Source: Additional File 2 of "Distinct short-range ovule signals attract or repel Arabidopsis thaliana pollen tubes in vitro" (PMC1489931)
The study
The authors set up an in vitro assay for pollen tube guidance. Pollen is placed on the stigma of a pistil cut off at the junction of style and ovary, and laid on agarose growth medium. Tubes emerge from the cut style and grow over the medium, where excised ovules have been placed about 2 mm away. The authors film how the tubes behave around the ovules.

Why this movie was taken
It is a close view of one GFP-tagged pollen tube and one ovule. Pollen comes from a LAT52:GFP line (Columbia), in which a pollen-specific promoter drives GFP, so green reports pollen tube contents. Pistil parts and ovules in the assay come from the male-sterile mutant ms1 (Landsberg), whose female structures are unaffected. Fluorescence is merged with bright field; the blue background is probably the bright-field image, but the paper does not say so. Single panel, one image every 10 min, clock printed from 0 to 260 min. Scale bar 50 µm.

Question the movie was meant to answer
What do the pollen tube and its GFP signal do over time in relation to the ovule, where, and does the tube's growth rate change?

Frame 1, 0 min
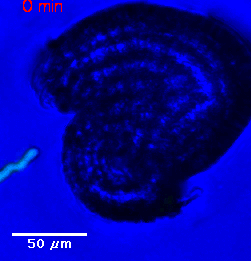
The system pairs a pollen tube, the male gametophyte, with an excised ovule that it would normally fertilise. The tube is a single tip-growing cell: vesicles fuse at its apex and extend the wall while it carries two sperm cells forward. Inside the ovule, curved integuments enclose the embryo sac, with its egg, central cell and synergids. From other work, the synergids secrete short-range attractants that draw the tube into the micropyle. One synergid receives it; the tube then stops and bursts, releasing the sperm. This assay removes the ovary's tissues, testing whether the ovule alone can guide a tube across medium, and whether growth changes as it nears. LAT52:GFP fills the tube's cytoplasm, so it should also reveal any discharge.

At the start, the tube is intact and still outside the ovule. GFP fills the visible shank up to a smooth, rounded apex, about 17 µm from the nearest ovule surface, so its contents are still contained. The shank bends, and its last segment points toward the ovule's side, roughly at the cleft between its two lobes. That suggests steering, but one frame cannot show attraction or growth rate. The micropyle cannot be identified with confidence. The very faint signal near the ragged, probably cut, edge is likely autofluorescence, since this tube has not arrived.

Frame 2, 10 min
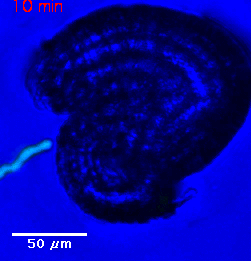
The pollen tube is elongating at its apex and has almost reached the ovule. Measured from the bend in its older shank, which drifted along with the ovule, it has added about 14 µm in 10 min, or roughly 1.4 µm/min. This is the first rate, so it cannot yet show slowing. The gap to the ovule surface has shrunk from about 17 to 3 µm, nearly all of it by growth.

The new segment bends away from the previous heading, so the tube now aims at the flank of the nearer lobe, just beside the cleft, rather than into the cleft as I suggested. Such a turn probably reflects a shift in the apical site of vesicle delivery, where Rho GTPase and calcium signals set direction in other pollen tubes. An ovule cue could drive it, but ordinary wandering could too.

GFP still fills the tube to a smooth apex, so the cell remains intact, with no discharge.

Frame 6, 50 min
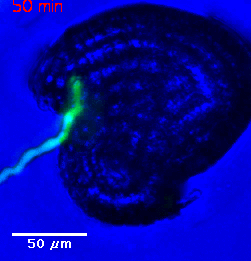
The pollen tube has reached the ovule, turned into the cleft and grown on into the lobe beyond it, probably through the micropyle. It touched the nearer lobe, probably the funiculus, by 20 min, then veered into the cleft by 30 min. From there it turned into the opposite lobe, where integument layers converge, and by 40 min its apex already lay well within that lobe's outline. Two turns toward one site fit guidance by a short-range, probably synergid-derived cue better than wandering, although surface contact could contribute.

Growth held near 1.4 µm/min until 40 min, then roughly halved, with only 6–8 µm added by 50 min. The slowing therefore follows entry rather than the approach. The tube may be slowing as it squeezes between integument cells or meets signals near the embryo sac. Its blurred, dimmer front suggests it lies deeper in tissue, so growth out of the focal plane could mimic slowing.

GFP remains confined to a tube shape; the faint haze beside it is probably scattered light, so discharge is not evident.

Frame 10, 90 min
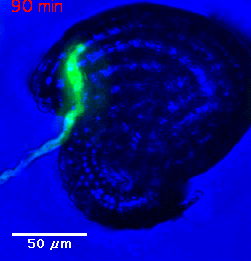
The pollen tube is still growing inside the ovule, but at about half its speed over the medium. It adds roughly 25 µm in 40 min, about 0.6 µm/min: near 0.5 at first, then perhaps 0.7–0.8 after 70 min. The slowing therefore persists while the apex is clearly visible, making loss of focus a weaker explanation for it. Tissue resistance or ovule signals could each contribute.

The tube passes the ends of the integument layers, then its apex hooks by 90 min to run along the outer rows, roughly parallel to the ovule surface. The embryo sac is not resolved, so synergid contact cannot be claimed.

GFP brightens in the thickened segment within the ovule while the outer shank dims and thins from about 70 min. Cytoplasm is probably moving forward, leaving a more vacuolated shank; in pollen tubes generally, callose plugs seal off such older regions. Better focus or optical spread could exaggerate the brightness and width. The surrounding haze grows too, but the tube keeps its shape and advances, so bursting is unlikely so far.

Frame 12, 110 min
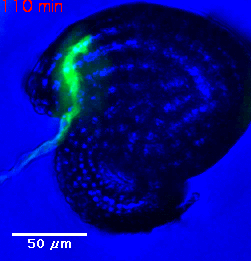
The pollen tube is still growing inside the ovule, but in uneven steps. After correcting for the ovule's drift, the apex gains only about 2 µm from 90 to 100 min while it broadens and brightens, then about 6–7 µm from 100 to 110 min, narrowing at its front and leaving a small shoulder behind. The average is near 0.45 µm/min, so the slowing persists, though the tube can still make short advances near 0.65. Probably wall and contents accumulate at the apex when tissue resists it, until it finds a path between cells; a signal from the ovule could also halt it briefly.

The new segment keeps following the outer integument rows, roughly parallel to the ovule surface. Arrival at a synergid remains unproven.

GFP fades further in the tube at the entry site and outside, supporting forward movement of cytoplasm. The haze brightens by about half beside the tube and now reaches the tissue above the apex, as scattered light should when the bright apex moves there. The tube keeps its sharp outline, so discharge is not evident.

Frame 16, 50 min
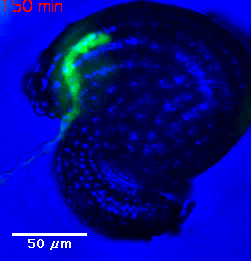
The pollen tube grows on between the ovule's cell layers, but more slowly again, and by 150 min it has nearly stalled. Corrected for drift, its apex gains about 13 µm in 40 min, roughly 0.3 µm/min, less than a quarter of its speed over medium. Growth remains uneven: about 2–3 µm by 120 min, then 5–7 µm by 130 min, 4–5 µm by 140 min, and less than about 1 µm in the last step. In that last step GFP fills the front, which was dimmer at 140 min, and the apex becomes blunt and rounded, so contents probably keep arriving while the wall stops advancing.

The tube curves with the adjacent integument row, so tissue probably channels and resists it, though an ovule-derived slowing signal remains possible. This path still does not show contact with a synergid.

Outside the ovule, the shank has dimmed, narrowed and become wavy, probably an emptying wall tube losing turgor behind a callose plug; the plug itself is not visible. Cytoplasm is thus concentrated near the growing end. GFP remains inside a sharply outlined tube and the neighbouring haze barely changes, so the cell has not visibly burst.

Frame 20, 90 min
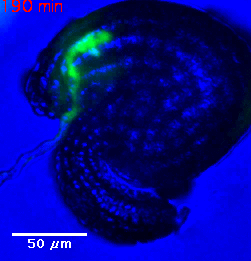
The pollen tube has almost stopped growing at its original apex and, by 190 min, appears to start a new outgrowth from its flank. Corrected for drift, the apex gains only about 1–2 µm in 40 min, close to the limit of measurement, while staying blunt and GFP-filled. The new lobe, about 5 µm long, appears only in the last step, on the inner side some way behind the apex, and crosses the adjacent integument row toward the ovule's interior.

Probably the stalled tube has moved its growth site, with vesicles now delivered to the flank where an inner cue or softer tissue favours it. A small leak into a neighbouring cell is also possible; one frame cannot decide, but most GFP remains tube-bound, so wholesale discharge has not occurred.

Bright GFP patches shift back and forth behind the apex, so the cytoplasm is still moving. Faint patches also come and go in the outer shank, which weakens my suggestion that it was already sealed and emptying.

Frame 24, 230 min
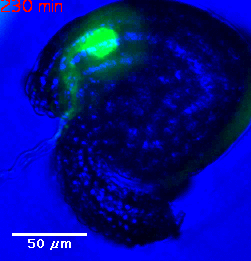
The pollen tube has probably burst and discharged into the ovule between 220 and 230 min, after a last spurt of growth. By 200 min the flank lobe adds roughly 12 µm, near the tube's speed over medium, and by 210 min it curls back to the original apex, enclosing an unlabelled cell or space. This orderly extension supports a new growth site over the leak I considered at 190 min, although haze toward the interior also rises as the loop forms, so slow leakage is not excluded.

At 220 min the loop's outline has barely changed while GFP brightens at the original apex. By 230 min GFP fills the enclosed space as an intense mass about 20–25 µm across, and the tube behind it dims modestly, as expected if turgor expelled its cytoplasm. The focal plane also shifts in this step, which could exaggerate the brightening, dimming and wider halo, but refocusing alone is unlikely to turn the ring into a larger solid mass.

The mass's sharp edge suggests containment, probably in the receptive synergid or the micropylar end of the embryo sac, though neither is resolved. Tube swelling remains possible. Sperm release and fertilisation cannot be seen.

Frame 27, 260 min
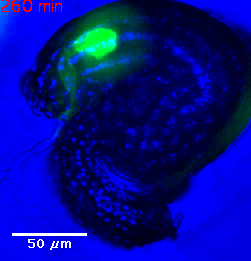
The pollen tube has stopped growing, and the GFP it probably released stays where it was deposited. From 230 to 260 min the mass moves only with the drifting ovule and keeps its 20–25 µm width and sharp edge. Its tube-side neck narrows at 250 min and fills again by 260 min, so some cytoplasm may still shift there.

This strengthens the case for a single, rapid discharge over gradual swelling, which should have continued. Soluble GFP would be expected to spread within minutes if unconfined, so a membrane or wall probably holds it, perhaps the receptive synergid's boundary. However, an integument row crosses the mass, so its location in the embryo sac is unproven, and saturated signal could hide slow leakage.

The tube within the ovule keeps faint, patchy GFP that is weaker by 260 min, and the outer shank is nearly dark, consistent with a largely emptied cell. Bleaching could contribute. Without sperm or egg markers, fertilisation remains unknown.

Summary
The ovule and pollen tube work as a guidance and delivery pair. The tube extends by secretion at its tip, and from other work, synergids attract it and trigger its burst. At 0 min the tube lay about 17 µm outside the ovule. It grew at about 1.4 µm/min, touched the ovule by 20 min, turned into the cleft by 30 min and was inside by 40 min, probably through the micropyle.

Inside, the tube followed integument layers at about 0.6 µm/min until 90 min, then unevenly at about 0.3–0.45 µm/min, and nearly stalled after 140 min. By 190 min it had started a flank outgrowth, which extended fast by 200 min and curled back by 210 min. LAT52:GFP shifted toward the growing end as the outer shank dimmed. Between 220 and 230 min GFP abruptly filled a mass 20–25 µm across while the tube behind dimmed, probably marking its burst. The mass stayed in place until 260 min.

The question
The tube turned into the ovule's cleft, entered, slowed and probably discharged its GFP-labelled cytoplasm inside. The 0–40 min frames show approach and entry at a steady 1.4 µm/min. The 40–150 min frames show slowing after entry, to almost zero, and the 150–190 min frames a stall, followed by a brief spurt at 190–200 min. The 220 and 230 min frames bracket the discharge, and the 260 min frame shows the GFP retained.

The movie answers clearly for the tube's path, the GFP redistribution and the change in rate, although growth in depth is missed. It answers only partly for where and why: the synergids and embryo sac are unresolved, the rupture fell between frames and coincided with a focal shift, and one pair cannot prove attraction.

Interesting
1. The tube stalled, branched from its flank and looped before discharging. In other Arabidopsis work, tubes slow or stop on arrival at the synergids, resume rapid growth, then burst (PMC4412406), so this may be synergid signalling. Confidence is moderate for the sequence, low for the cause. Test: image a synergid marker and calcium every minute, and compare *feronia* ovules.

2. The GFP mass kept a sharp edge for 30 min, so a membrane or wall probably confines it. Confidence is moderate, because saturation could hide leakage. Test: use synergid-membrane and sperm-nucleus markers with optical sections, and photobleach part of the mass.

3. Faint signal along the ovule's far flank rose slowly from about 80 min, doubled in one step at 230 min with the focal shift, then stayed level. A similar rim in a companion movie is present before any tube touches the ovule, so autofluorescence or scattered light is the likelier source here. A second, out-of-focus tube skirting the ovule remains possible, with low confidence. Separately, a blurred glow outside the ovule's micropylar side grows from 90 min and may be other GFP tubes nearby. Test: image a wider field and depth, with differently labelled tubes and an unpollinated ovule control.

